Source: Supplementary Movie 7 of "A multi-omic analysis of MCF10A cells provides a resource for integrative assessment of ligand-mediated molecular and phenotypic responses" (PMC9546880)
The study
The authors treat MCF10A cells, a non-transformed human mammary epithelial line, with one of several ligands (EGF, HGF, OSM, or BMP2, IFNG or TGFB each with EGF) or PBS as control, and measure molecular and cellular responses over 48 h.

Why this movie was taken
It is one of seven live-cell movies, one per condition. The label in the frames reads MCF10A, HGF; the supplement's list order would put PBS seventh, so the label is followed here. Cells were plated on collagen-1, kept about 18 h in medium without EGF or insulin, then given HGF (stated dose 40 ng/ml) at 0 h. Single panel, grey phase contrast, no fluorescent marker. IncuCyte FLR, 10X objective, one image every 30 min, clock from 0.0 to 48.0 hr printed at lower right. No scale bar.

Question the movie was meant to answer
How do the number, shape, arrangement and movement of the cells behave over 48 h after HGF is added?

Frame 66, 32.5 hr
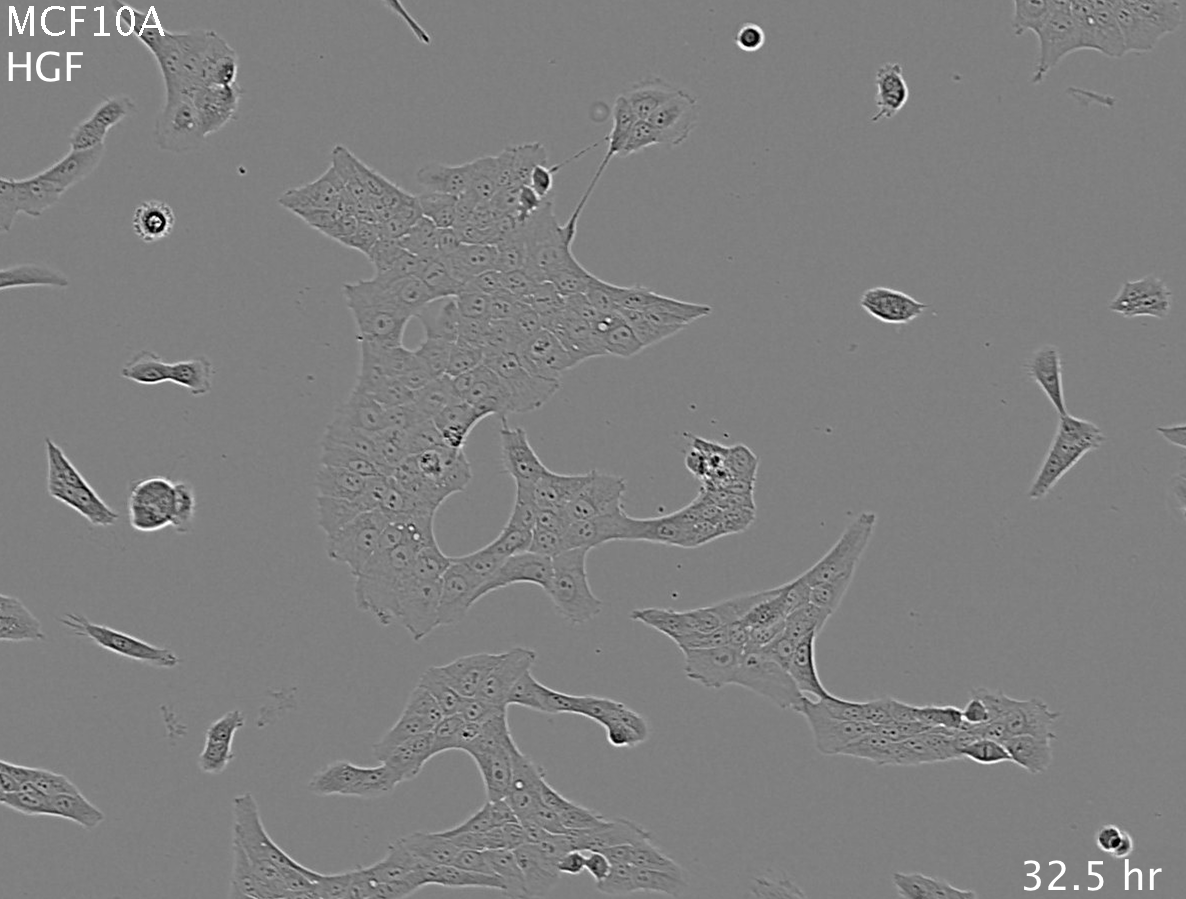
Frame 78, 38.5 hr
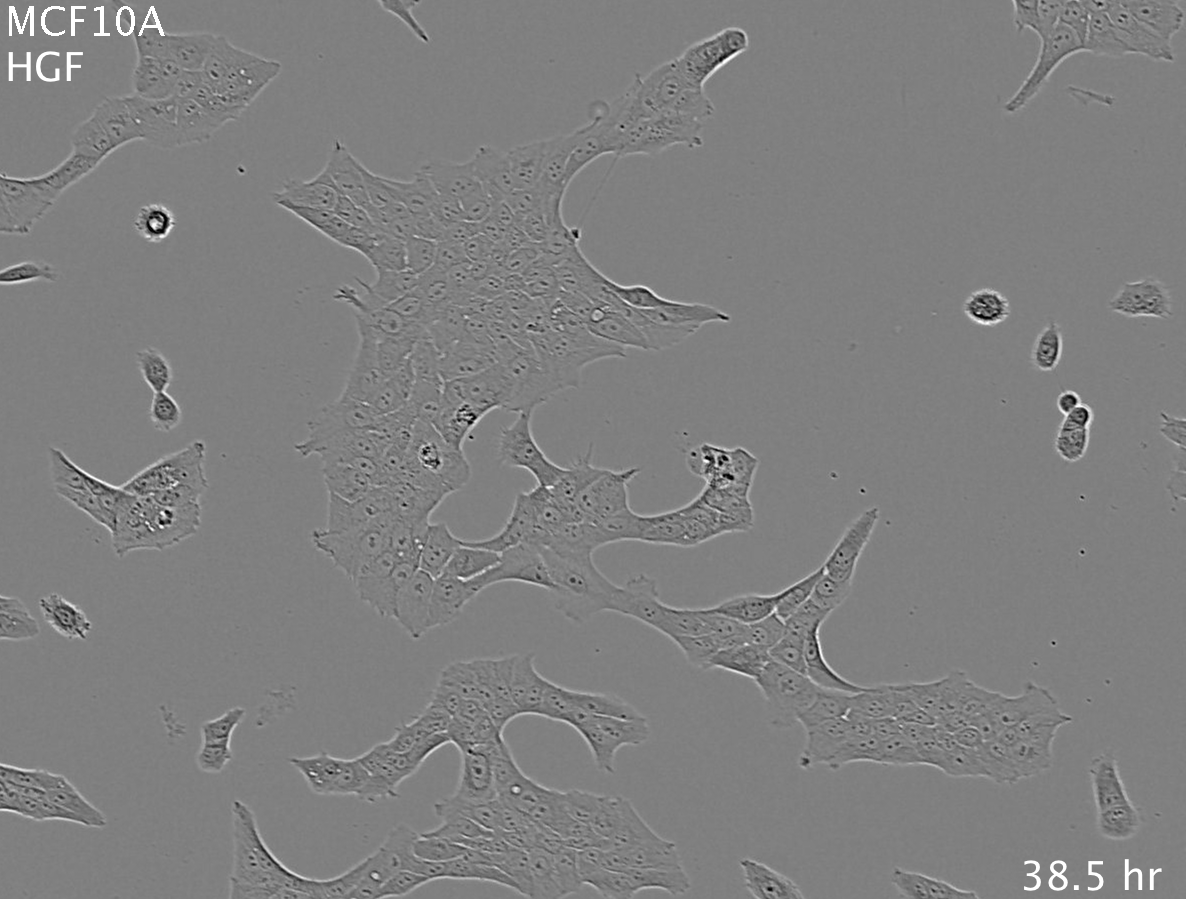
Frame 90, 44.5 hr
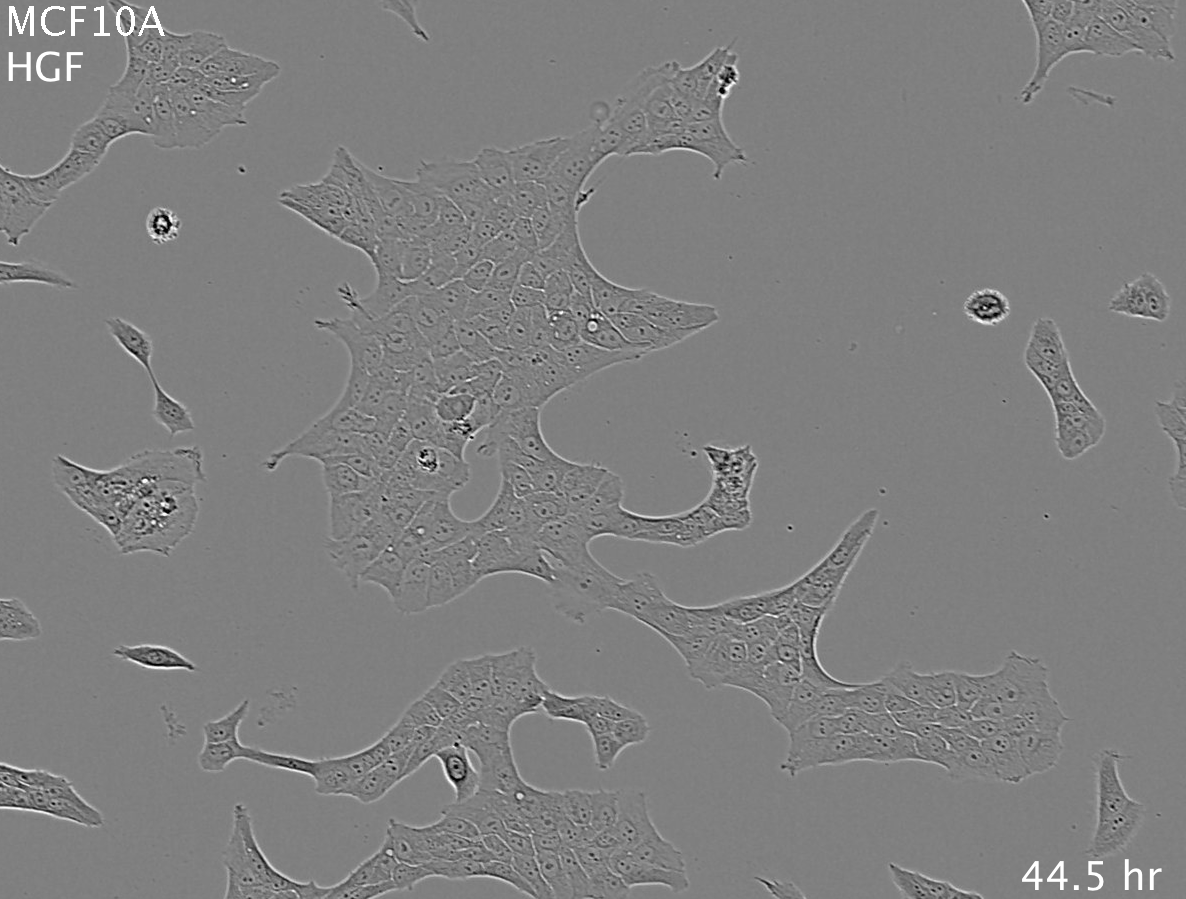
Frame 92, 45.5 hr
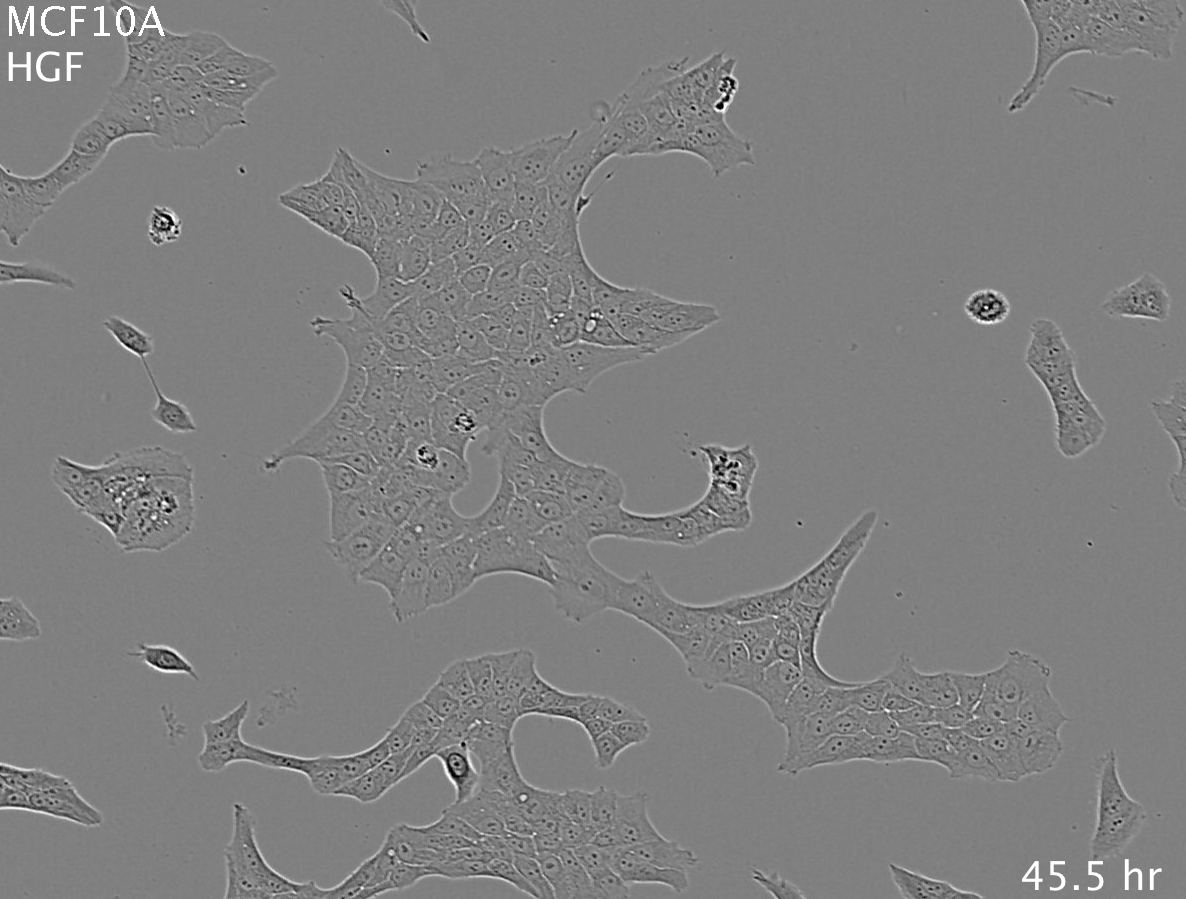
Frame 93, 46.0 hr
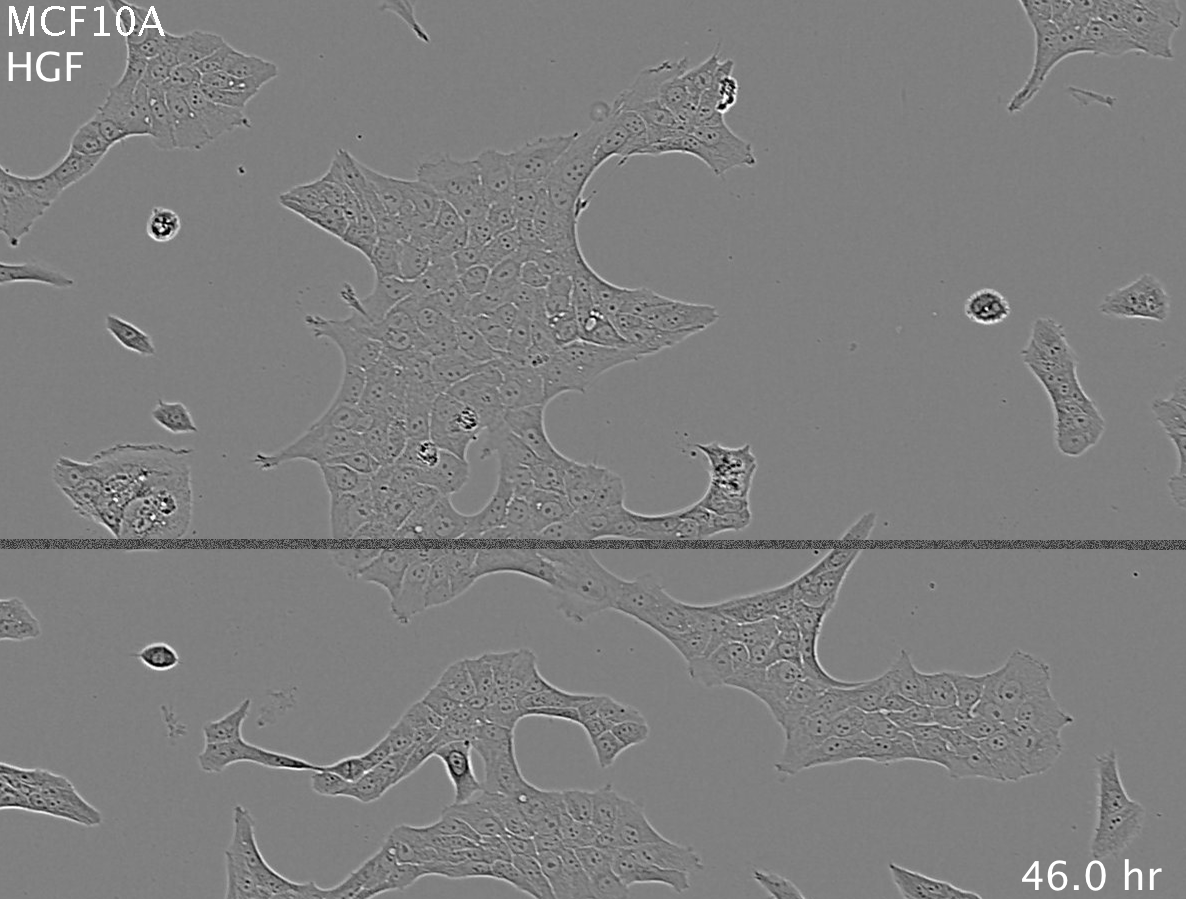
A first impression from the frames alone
Two sisters stay joined by a thinning thread for about 14 h, then the thread goes without recoil. Seen: a lone cell divides at 31.5 hr. In the sampled frames its daughters are still joined, first at a waist, then by a tether and finally by a straight fine thread at 45.5 hr, which is gone at 46.0 hr while both bodies stay put. Known: abscission in cultured epithelial cells usually takes a few hours at most. Inference: this may be a persistent cytokinetic bridge (delayed abscission), or a junctional tether or nanotube. The lack of recoil argues against a strongly loaded link and fits a cut or passive failure. The earlier notes treated it mainly as a tension-bearing junction.

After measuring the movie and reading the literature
Sister cells stay attached, then draw a thread
One pair of daughter cells stayed attached for about 14 hours after division, mostly by a broad contact; the thin thread appeared only in the last four to five hours as they crawled apart, so it need not be a division bridge that failed to be cut.

What the link is made of cannot be tested here: the movie has no midbody, junction or cytoplasmic marker. What follows concerns one pair.

The event is real. A lone cell divides at 31.5 h and its daughters are joined in every frame until 45.5 h and apart at 46.0 h, with negligible drift.

The stills could not show how the join changes. The daughters first share a broad waist. It widens again to 18-19 px at 36.5-37 h while the nuclei come closer, and a pale line like a cell boundary crosses it. The neck narrows from 38.5 h, and a thread exists only from about 41 h, reaching 52 px by 45.5 h. The "14 h thread" is a contact for about 9.5 h and a thread for 4.5-5 h.

A late thread need not be the bridge left by division. In the same movie one cell that had been free touched an island and later drew a thread from it; in BMP2+EGF one thread changed partner. These threads have similar widths, 1.5-2.25 px against 2.0 px, but this is near the resolution limit. Sister attachment varies: about 3 h to a thread and parting in one BMP2+EGF pair, 5.5-6 h in one HGF pair, and beyond 35 h in 2 of 2 PBS pairs followed in every frame. One PBS pair may be a failed division and the other has a narrow neck at times, so neither proves an ordinary contact. Inference: attachment time reflects when cells move apart rather than when abscission occurs.

No outsize body recoil is seen: +5.2 px across the break, against +7.1 and +3.9 just before, and 1% area change. Of four comparison partings, two show large movement and two do not. So the measure can detect recoil, but its absence is ordinary, and at 30 min per frame it cannot tell a cut from passive release. The stub itself shortens.

Best reading (about 75%): a sister contact drawn into a tether by migration. Delayed abscission (about 15%) remains open, because a bridge could be hidden in the contact and no midbody could be resolved. I found no mention of it in the source text, in Figs 1, 2 and 7, or in the supplement passages read. Tubes from cells dislodging after contact and late tension-driven parting of sisters are published. One unlabelled example adds little; interest is low.

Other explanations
1. Delayed abscission, bridge uncut for 14 h (about 15%). For: true sisters, never seen apart; one published MCF 10A set finished abscission within a 4-6 h recording, so 14 h would be unusual if this were a bridge. Against: broad re-widened waist with boundary-like line, late thread, no lasting bulge, a similar thread from a new contact. Not excluded.
2. Open nanotube formed as touching cells move apart (about 9%). For: this mode of formation is described in a review. Against: continuity and actin untested; overlaps with the best explanation.
3. Artefact (about 1%). Drift is at most 0.2 px and every frame was followed. Frame 93 has a dark scan band elsewhere in the field; the thread stays absent in 94-97.
Recoil: of 4 comparison partings, 2 show large movement (separation +49 px, frames 39-40; one sister moves 56 px with area -36%, frames 26-27) and 2 do not: early upper-right pair, and BMP2+EGF sisters, which came closer (101 to 91 px, frames 60-61). So absence of recoil is ordinary (3 of 5 including the candidate), and at 30 min per frame a fast recoil is unseen. It does not favour a cut over passive release.

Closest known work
Nearest: PMC7226329 (opened), a review stating that nanotubes form when attached cells dislodge after contact. Same mode of formation; different cells, with molecular evidence.
PMC5823655 (opened): fibroblast and NMuMG sisters held in suspension part by tension hours after re-plating (most within 9 h). Same: late mechanical parting. Differs: adhesion withheld, midbody proteins stained.
PMC9730121 (opened, passages): bridge tension delays abscission in HeLa; control cut at 65 min in one assay. Same: sisters pulling on a link. Differs: marked bridges, shorter times.
PMC2893098 (opened): MCF 10A cytokinesis imaged 4-6 h; 11 cells completed abscission.
PMC7140442 (opened, no keyword match; abstract): EGF changes junctions in IAR-20 cells.
PMC5379206 (abstract only): states that HGF attenuates cadherin adhesion and raises pulling forces.
Left as new: only one unlabelled example in HGF-treated MCF10A, with its timing.

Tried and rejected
Threshold neck width failed at the boundary line; halo width failed on the thinnest threads. Patch registration replaced by segmented centroids. Thread FWHM did not separate thread classes. An object count cannot tell two joined cells from one binucleate cell in PBS. Lone upper-right pair (frames 53-58) became one round outline and was not scored. Lower-left pair (frames 34-39) has unknown kinship. No census of attachment times: comparison cases were chosen by eye, so no rate or HGF effect is claimed.

